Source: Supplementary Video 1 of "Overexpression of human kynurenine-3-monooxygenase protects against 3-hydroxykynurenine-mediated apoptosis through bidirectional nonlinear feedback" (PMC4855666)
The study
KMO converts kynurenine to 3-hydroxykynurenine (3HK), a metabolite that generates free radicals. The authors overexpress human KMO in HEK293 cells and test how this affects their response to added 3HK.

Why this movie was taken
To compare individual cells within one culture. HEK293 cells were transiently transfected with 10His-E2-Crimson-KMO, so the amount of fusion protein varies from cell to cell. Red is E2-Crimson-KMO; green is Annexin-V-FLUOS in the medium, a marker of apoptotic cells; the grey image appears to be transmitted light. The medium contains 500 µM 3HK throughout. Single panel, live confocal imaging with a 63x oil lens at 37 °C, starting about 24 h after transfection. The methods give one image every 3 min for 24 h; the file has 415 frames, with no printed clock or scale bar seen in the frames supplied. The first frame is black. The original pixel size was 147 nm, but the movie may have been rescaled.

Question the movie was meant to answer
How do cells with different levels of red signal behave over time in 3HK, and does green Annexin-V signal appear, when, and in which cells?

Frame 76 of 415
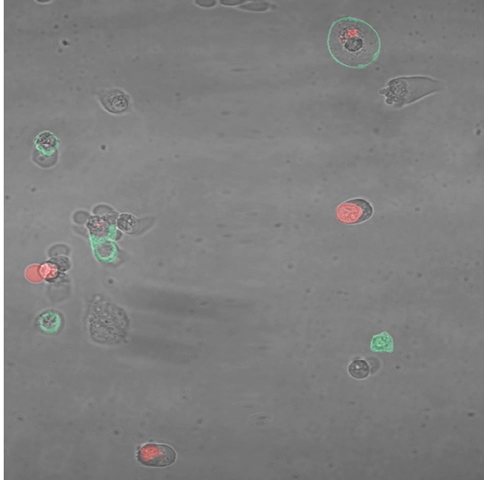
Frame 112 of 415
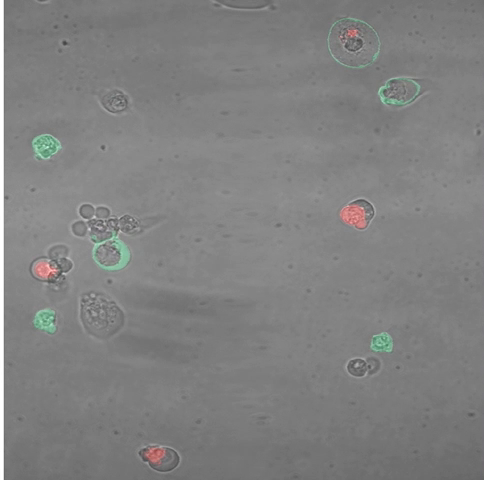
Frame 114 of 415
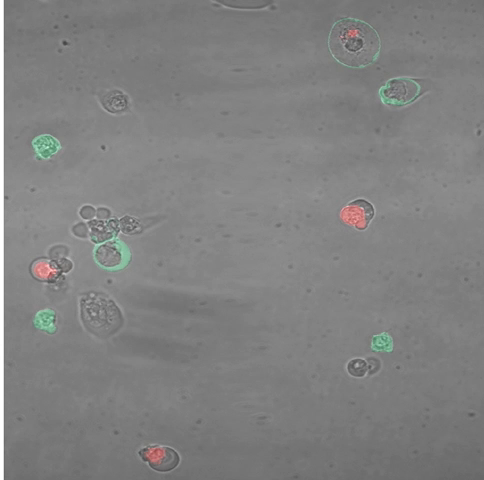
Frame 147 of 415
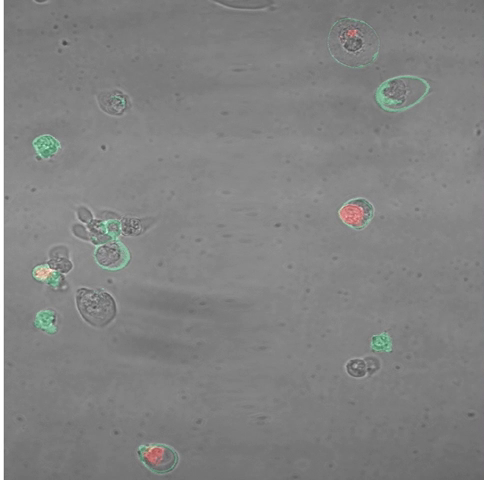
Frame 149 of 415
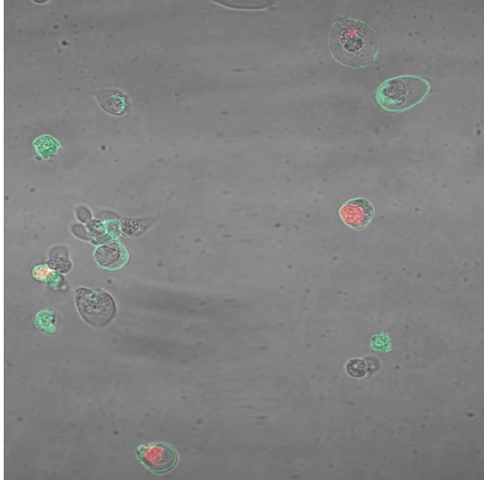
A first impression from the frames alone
A bleb loses its KMO signal about two hours before Annexin-V can be seen. Frames show an evenly KMO-filled bleb at frames 60-83. By frame 95 a clear, still rounded halo surrounds a smaller KMO core, and no Annexin-V is seen until about frame 126. Established knowledge: Annexin-V is about 36 kDa, smaller than an E2-Crimson-KMO fusion, and would bind inner-leaflet phosphatidylserine if it entered. Leakage of intact fusion through a stable hole should therefore usually admit the probe. Inference: the soluble pool was withdrawn or degraded, a brief rupture resealed, or fluorescence was quenched by the changed interior. The notes list retraction or leakage but do not address this size problem.

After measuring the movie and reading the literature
Clear halo is probably a bleb leaving focus
In one dying human cell, a red membrane bubble seems to lose its colour about two hours before a death stain appears, but the same bubble had shown such a clear rim before and turned fully red again, so the likeliest cause is that it moved out of the thin imaged slice; this could not be tested directly.

Three tests that would settle this cannot be run: there is no z-stack, no raw channel, and the overlay red is close to a plateau, so total KMO cannot be summed. What follows concerns one cell.

That cell carries a large red bleb. From frames 83-84 a clear halo with a dark outline surrounds a smaller red area, and it is present in every frame measured to 124. Annexin-V colour rises only from 126-130. The picture the first reader described is real.

That the bleb lost its KMO is not shown. Displayed red falls to 0.63 of its earlier area, but at frames 63-64 the same cell fell to 0.66 and then returned to 0.99. Clear rims also appeared at frame 38 and, partly, at 52, and refilled. Thus 3 of 3 earlier episodes were reversible. Contents spilled into the medium would not come back. When the late halo begins, the bleb is moving: its edge shifts inward over 81-85 and its lobe comes to lie over the cell body. The rim is dark in 43 of 43 halo frames, as expected for a sphere partly outside the focal plane. Three other red cells change little at this step (0.91-1.05).

Several results go against this reading. The late halo never refilled. A dark rim also occurs in 8 frames with little or no gap, so it is not specific. Sharpness of two background patches drifted over frames 81-91. Most important, 2 of 2 other bright KMO cells have red-free blebs with sharp, bright rims long before Annexin-V. Blebs that never held much KMO are therefore ordinary here, which fits its mitochondrial location (Figure 2), and a retracted red bleb inside a KMO-poor blister is a serious rival.

I put movement out of the optical section at about 75%, retraction with a KMO-poor blister at 15%, and true loss with a briefly broken membrane, leak, degradation or quenching at about 7% together. Under the first two, no hole is needed and the size argument against leakage has nothing to explain. Cause is inferred, not seen.

The paper reports only earlier apoptosis in low expressers. All eight Figure 4 panels were opened; they show this cell with two lobes at 4 and 6 h, compact without green at 8 h, yellow at 10 h, with no comment. The nearest opened paper, PMC4632591, gives bleb retraction in 1-2 min, faster than one frame. Nothing new is established; I class the claimed signal loss as a probable optical-section artefact.

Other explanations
1. The red bleb was drawn back into the body and a KMO-poor blister or cortex-free rim remained: about 15%. For: lobe merges with the body over 81-86; red-free blebs before Annexin-V in 2 of 2 other bright KMO cells; KMO fusion is described as largely mitochondrial (Figure 2). Against: one continuous outline through 81-84; earlier halos refilled. 2. Brief rupture and resealing with true loss: about 4%. For: never refills. Against: outline does not collapse, same-size earlier drop reversed. 3. Stable leak: about 1%; should admit Annexin-V (established size knowledge). 4. Degradation or quenching: about 2%; the drop takes 1-4 frames in step with movement. 5. Bleaching: about 1%; other red cells 0.91-1.05, although the dim top cell was already declining. 6. Whole-field focus change: about 2%; the right cell is unchanged (1.05), but patch sharpness drifted slowly.

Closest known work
Nearest: PMC4632591 (passages opened), a bleb-retraction model stating that blebs expand in 10-30 s and retract in 1-2 min. Same: a bleb can move or withdraw within one 3-min frame. Different: no dying cells, KMO, Annexin-V or emptied bleb. PMC10329692 (passages opened): reversible blebbing and PS exposure in stressed neuronal cells; no emptied bleb in the passages read. PMC4855666 (source, passages and Figures 2-4 opened): same cell, no comment. PMC6414319 (abstract opening only): dynamic versus apoptotic blebbing. Left as new: nothing established; only an uncommented appearance in one cell. Four title/abstract searches are limited.

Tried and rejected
Conservation of integrated red: cannot be run, overlay near-saturated and thresholded. Residual red in the halo (R-G 0-4 against 0): indistinguishable from colour-compression bleed. Circle fit for bleb height: unstable; no height claimed. Dark rim as proof of defocus: weakened, present in 8 frames without a halo. Patch sharpness as proof of fixed focus: weakened, two patches drift over 81-91. Hidden red in Figure 4 at higher gain: too coarse. First bleaching check was by eye; now measured. A check failed on black frame 113 and was rerun as a check. The left-box green at frame 91 belongs to the neighbouring lower cell.

